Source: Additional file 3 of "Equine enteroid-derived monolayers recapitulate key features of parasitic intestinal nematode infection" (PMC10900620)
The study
The authors grow stem cell-derived organoids from horse mid-jejunum (enteroids) as flat epithelial monolayers, so that infectious third-stage larvae (L3) of horse gut nematodes can be placed directly on the apical surface. They use imaging and gene expression to study how larvae and epithelium interact.

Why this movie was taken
It is part of the live-cell imaging. Monolayers were grown on alumina membranes in custom imaging chambers and given a mix of 15-20 L3 each of Parascaris univalens, Strongylus vulgaris and cyathostomins; the last two had their sheaths removed first. The caption identifies the larva shown as S. vulgaris, after two days of co-incubation; nothing printed in the frames confirms the species. Single panel, greyscale differential interference contrast (DIC), 60x objective, 37 °C; no fluorescent marker. No cytokine treatment is described for this experiment. Frame interval and duration are not stated, and no clock is printed. Scale bar (black) 50 µm.

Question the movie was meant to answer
What does a larva do at the apical surface of the epithelium after two days in co-culture, and how does it interact with the cells?

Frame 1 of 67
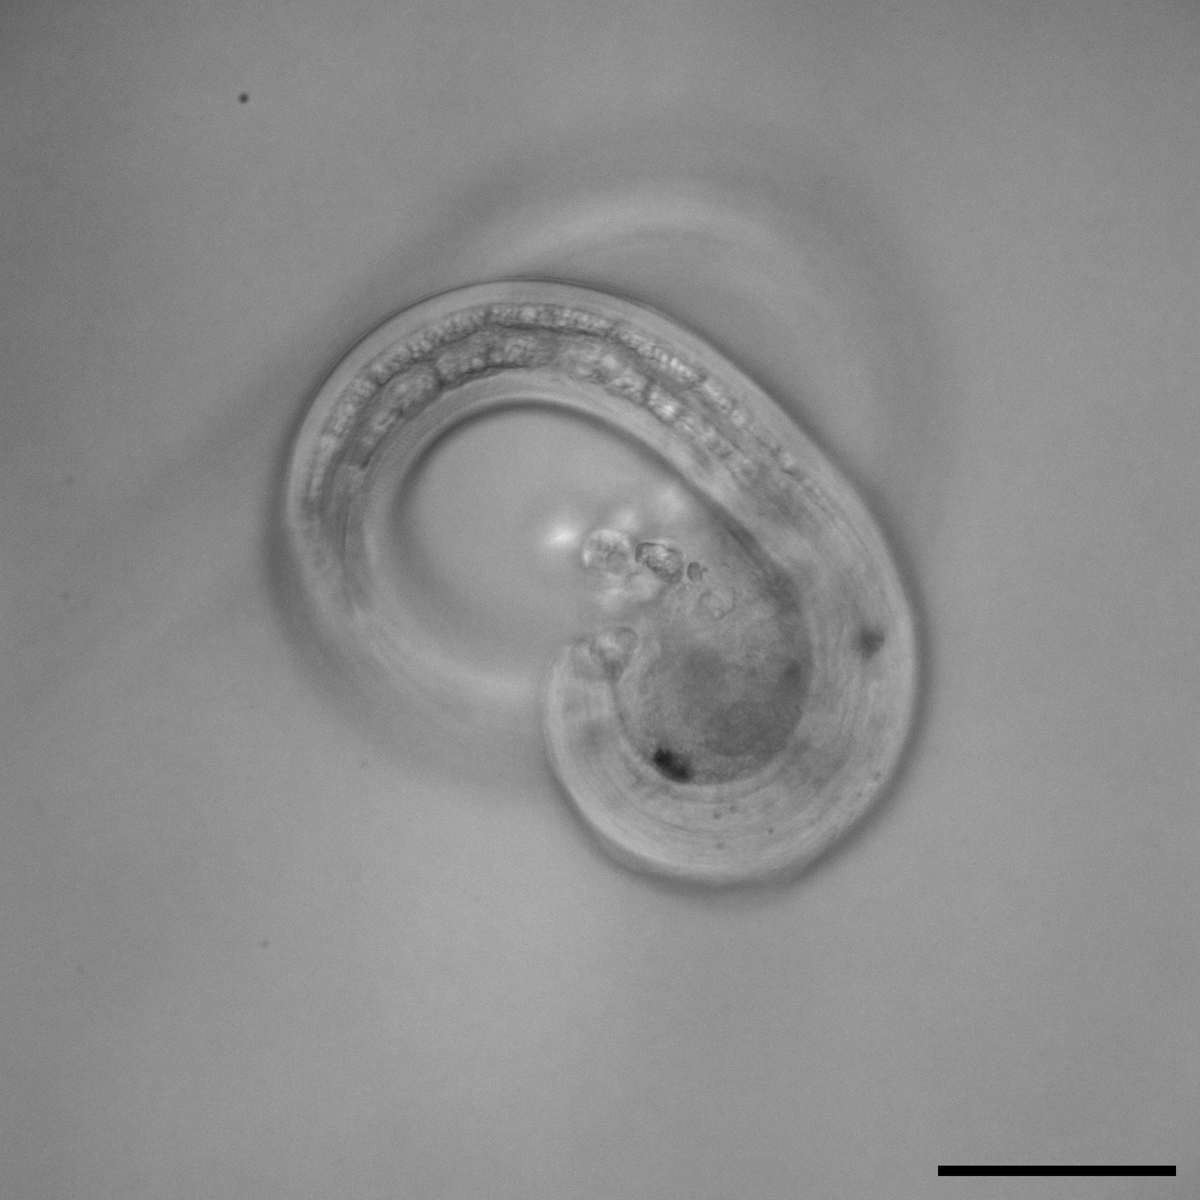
The system pairs a parasite with its host tissue: a *Strongylus vulgaris* L3 (species from the caption) on the apical side of a monolayer grown from horse jejunal stem cells. In the horse, exsheathed L3 penetrate the mucosa of the large intestine and moult there, and the resulting L4 migrate into the mesenteric arteries (PMC4672185). The epithelium opposes them with junction-sealed cells and mucus. This monolayer, from a gut segment upstream of that usual entry site, offers larvae its apical face directly, without immune cells or underlying tissue, so the movie can ask whether a larva ignores, probes or damages the cells.

The larva is bent into a tight hook, which its longitudinal muscles produce by shortening on one side against the pressurised body cavity and elastic cuticle. Its organs look intact: large granular intestinal cells, probably rich in the reserves that fuel an L3 before it reaches a host, line the mid-body. Whether this larva has begun to feed is unknown. The clearer, blunt end is probably the head and pharynx, while the rest of the body curves out of focus.

Several rounded cells and a finely granular mass sit in the hook, with one or two cells touching the blunt tip. They are probably shed epithelial cells held in mucus or debris, but whether the larva detached them is unknown. The intact sheet is not resolved in this focal plane, and one frame cannot show whether the larva is moving or feeding.

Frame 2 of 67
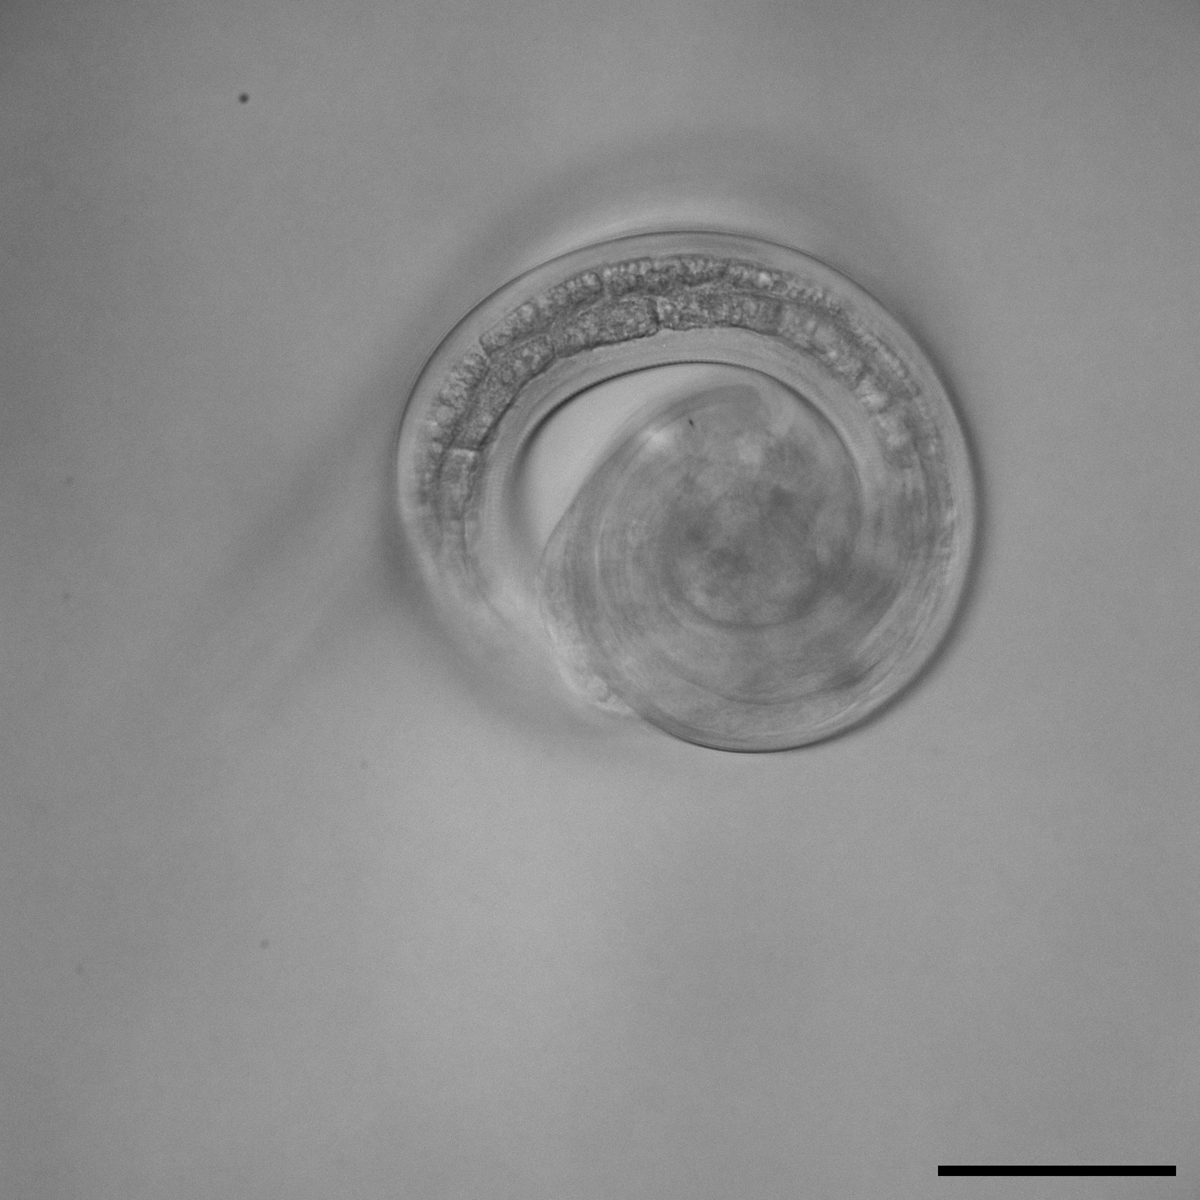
The larva is alive and actively bending: it has tightened its open hook into an overlapping coil, with the blunt end now probably curled inside the loop. This is a change of body shape, which a drifting chamber could not produce. Sustained longitudinal muscle contraction on the concave side would do this. The fine beading along the inner edge is probably the cuticle's rings, which let it fold without buckling.

The intestinal cells are now in focus, in two rows of large, roughly rectangular cells with distinct borders, each roughly 20-25 µm long. Cells this short fit the 32 of an *S. vulgaris* L3 better than the eight of a cyathostomin L3 (PMC9743504), so this supports the caption, although a full count is not possible.

The rounded cells are no longer resolved inside the loop; a small cell-like body lies at the coil's outer edge. The coiling may have swept up or hidden the loose material. Neither penetration nor feeding is visible.

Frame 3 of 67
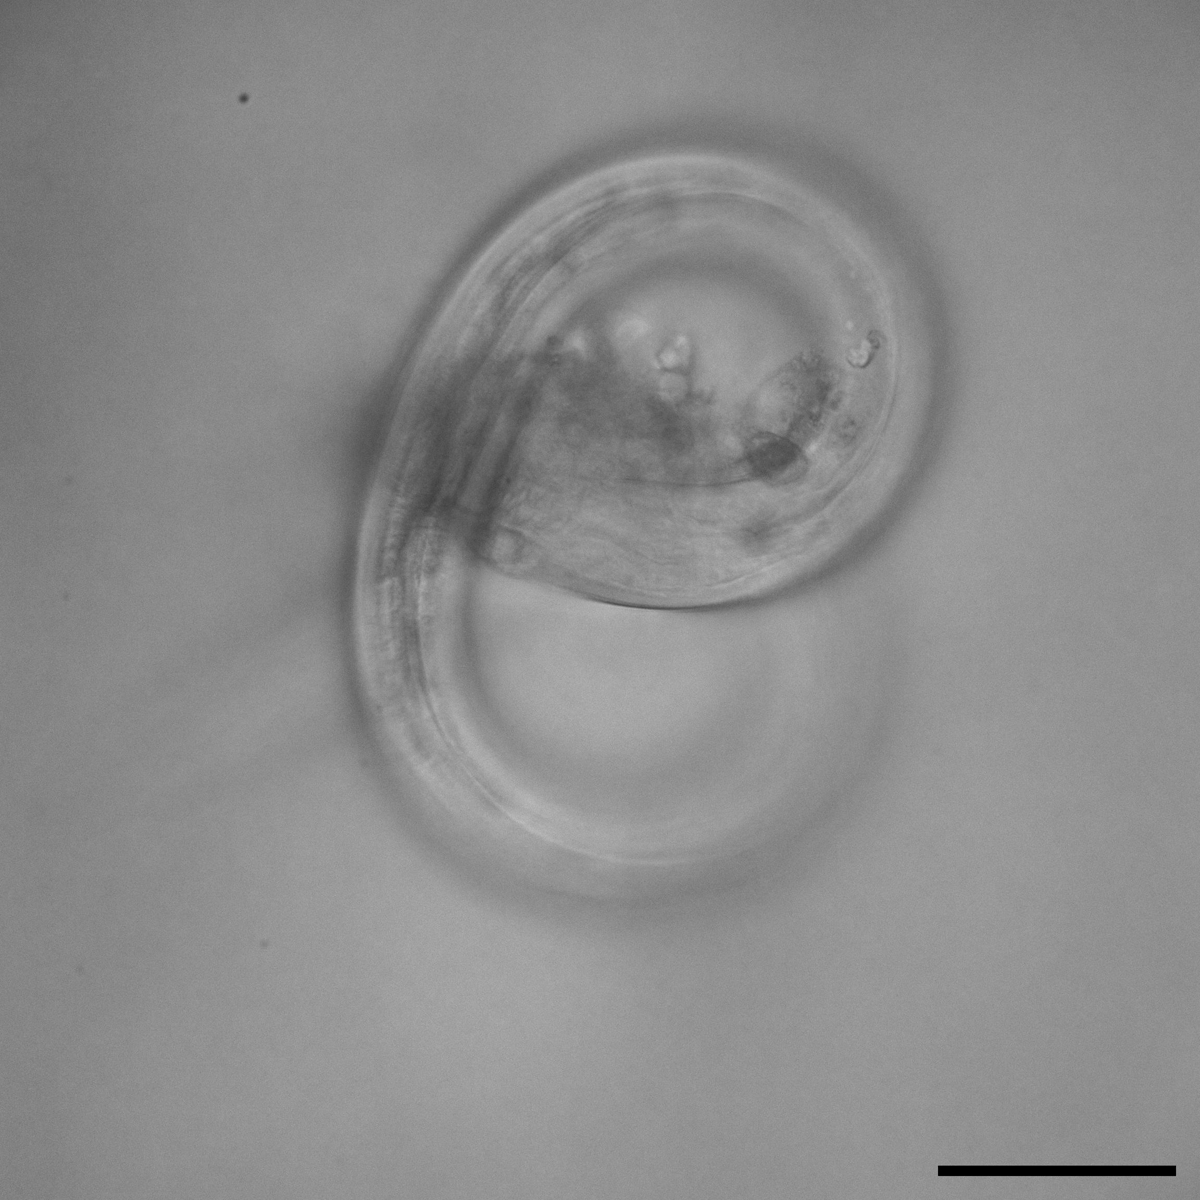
The larva has loosened its tight coil into an open "e" shape, with one closed loop and a wider hook trailing from it. The whole body still bends the same way, so the longitudinal muscles on one side are probably still shorter, but contraction has eased along part of the length. Pressure in the body cavity and the springy cuticle would then push that stretch open. The hook is blurred while the crossing part is sharper, so the larva is working in three dimensions; the intestinal cell borders are lost to focus.

Rounded cells and granular material are visible again inside the closed loop, so the coil had probably hidden them rather than dispersed them. A dark, compact cell and a larger granular body lie against the inner body wall. They may be dying shed epithelial cells, held by mucus or simply enclosed by the larva. None is clearly at the mouth, so contact is supported, but feeding or damage to the intact sheet is not.

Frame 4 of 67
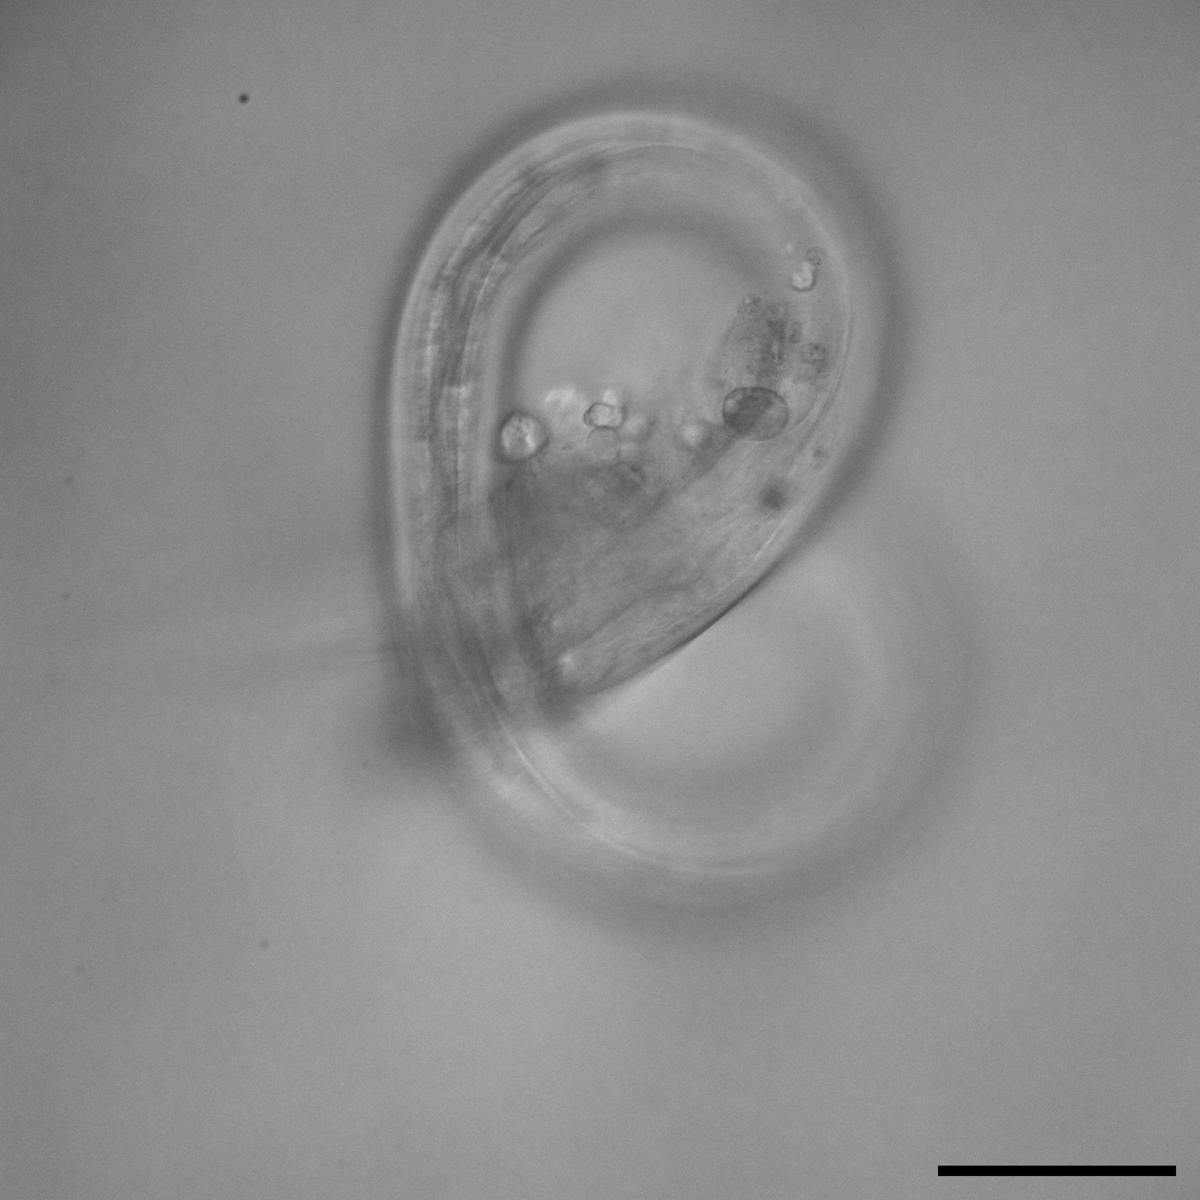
The larva is carrying cells along with its body. It has drawn the closed loop into a long teardrop, with the limbs now crossing farther toward the blurred hook, as if the muscles relaxed along the sides while the bend at the loop's crown held. The oval dark cell, the granular body and the small pair of cells shift together and keep their places along the inner body wall. The oval cell also lies about 19 µm from a dark spot on the body. This favours adhesion to the cuticle, probably through mucus or sticky debris, over simple enclosure, although fluid dragged along by the larva could also carry them.

The central cell cluster moves in a different direction, so the granular material is probably deformable, stretched between the limbs. A smooth, round cell about 10 µm wide now shows beside the opposite limb, probably uncovered or brought into focus.

The dark cell's shading continues into a band beyond its edge, so my earlier reading of it as dying is weaker. Feeding and damage to the sheet remain undemonstrated.

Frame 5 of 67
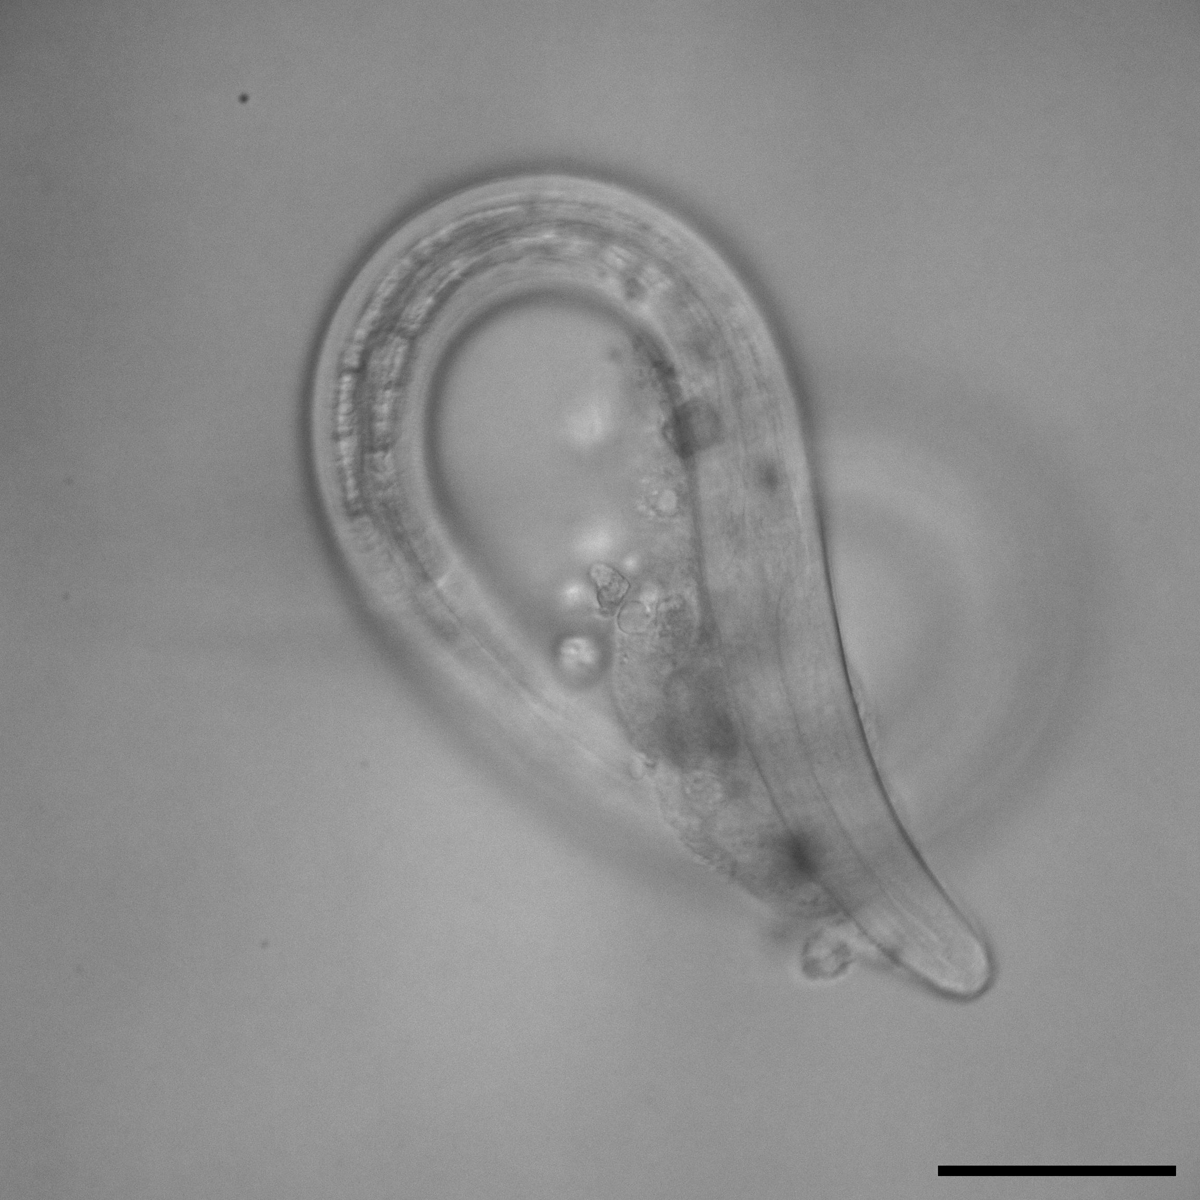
The larva has swung its probable head end out of the loop and nearly straightened it, leaving the blunt tip free beyond the crossing. The shortened longitudinal muscles on the concave side probably relaxed there, with opposing muscles, body pressure and cuticle elasticity straightening the limb. The mid-body still bends tightly, so different stretches are controlled separately. Fine lines run along the clear limb toward the tip, while two rows of granular intestinal cells begin only around the bend. This fits a pharynx in front of the intestine and strengthens the head reading, although the mouth is not resolved.

The granular mass and its cells follow this limb, now lying along its inner side for well over 100 µm. My idea that the mass stretches between both limbs needs revising: it probably adheres mainly to the head limb, through mucus or debris. The nearest cell-like body trails about 25 µm behind the tip, which is clear of cells, so this shows dragging rather than feeding.

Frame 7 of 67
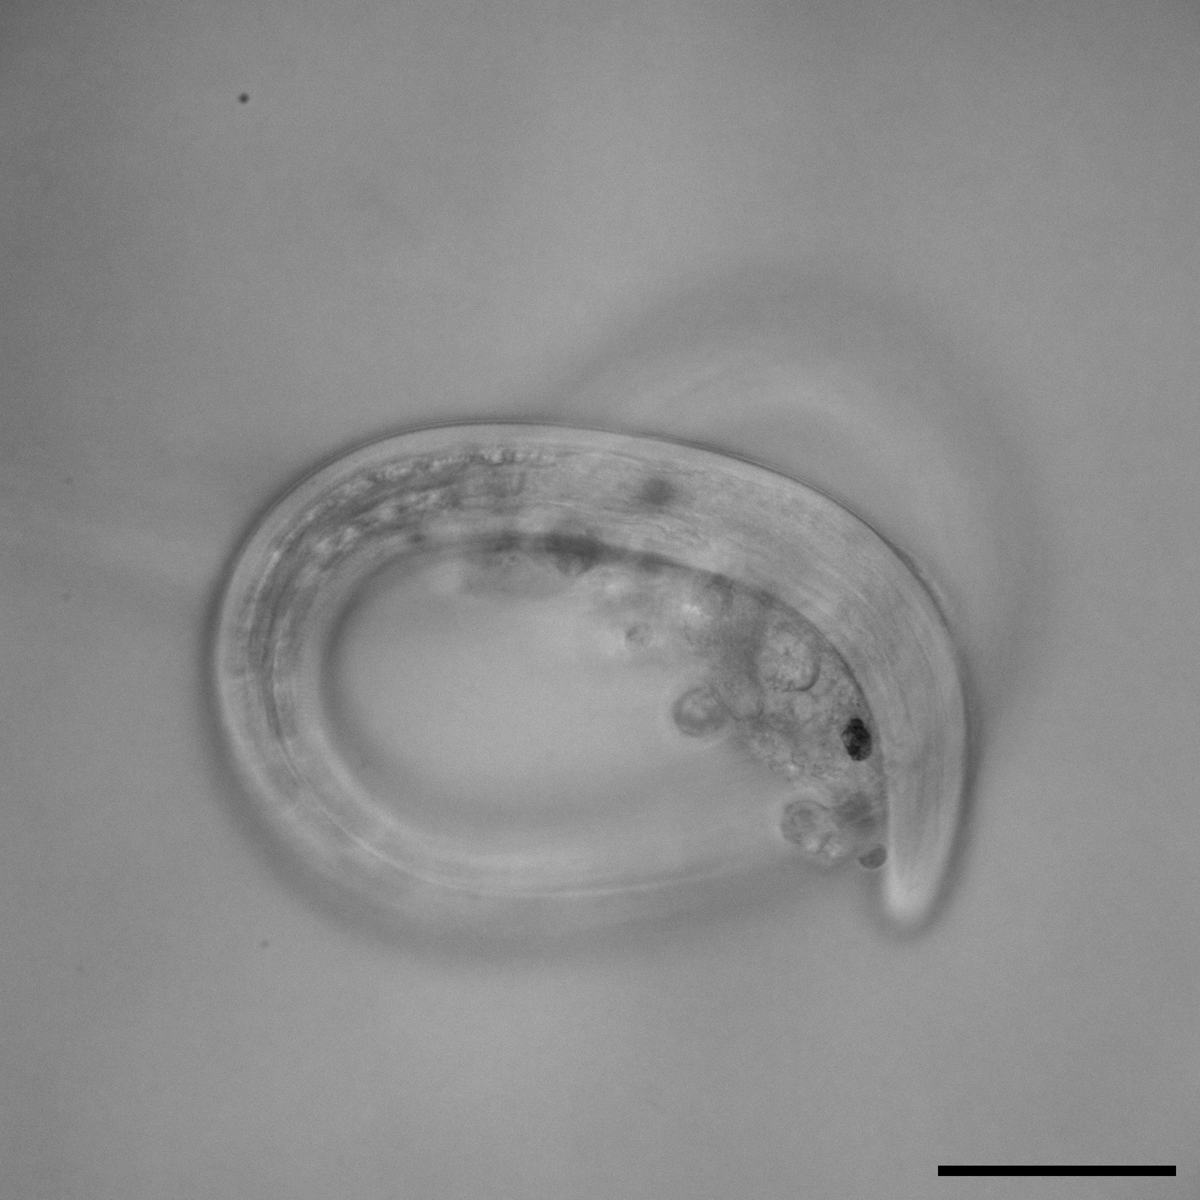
The larva has shifted its bending forward: the probable head end, which curved slightly outward, now flexes into the loop while the mid-body bend opens into a broad oval. The longitudinal muscles on the inner side probably now contract near the front as those around the mid-body relax. Such local control lets a head sweep and probe, but this movement could equally be unspecific writhing. The blunt tip has left focus, so contact with the epithelium cannot be judged.

The granular mass swings with the head limb and bunches on its concave side. A compact, mottled dark body stays about 40 µm behind the tip throughout, and was probably the blurred spot seen there before, which strengthens adhesion over passive enclosure. It may be a condensed dying cell or debris. Neighbouring rounded cells, roughly 10-12 µm wide, keep distinct outlines, so dragging has not visibly burst them. A small body now lies about 15 µm behind the tip, but ingestion is not visible.

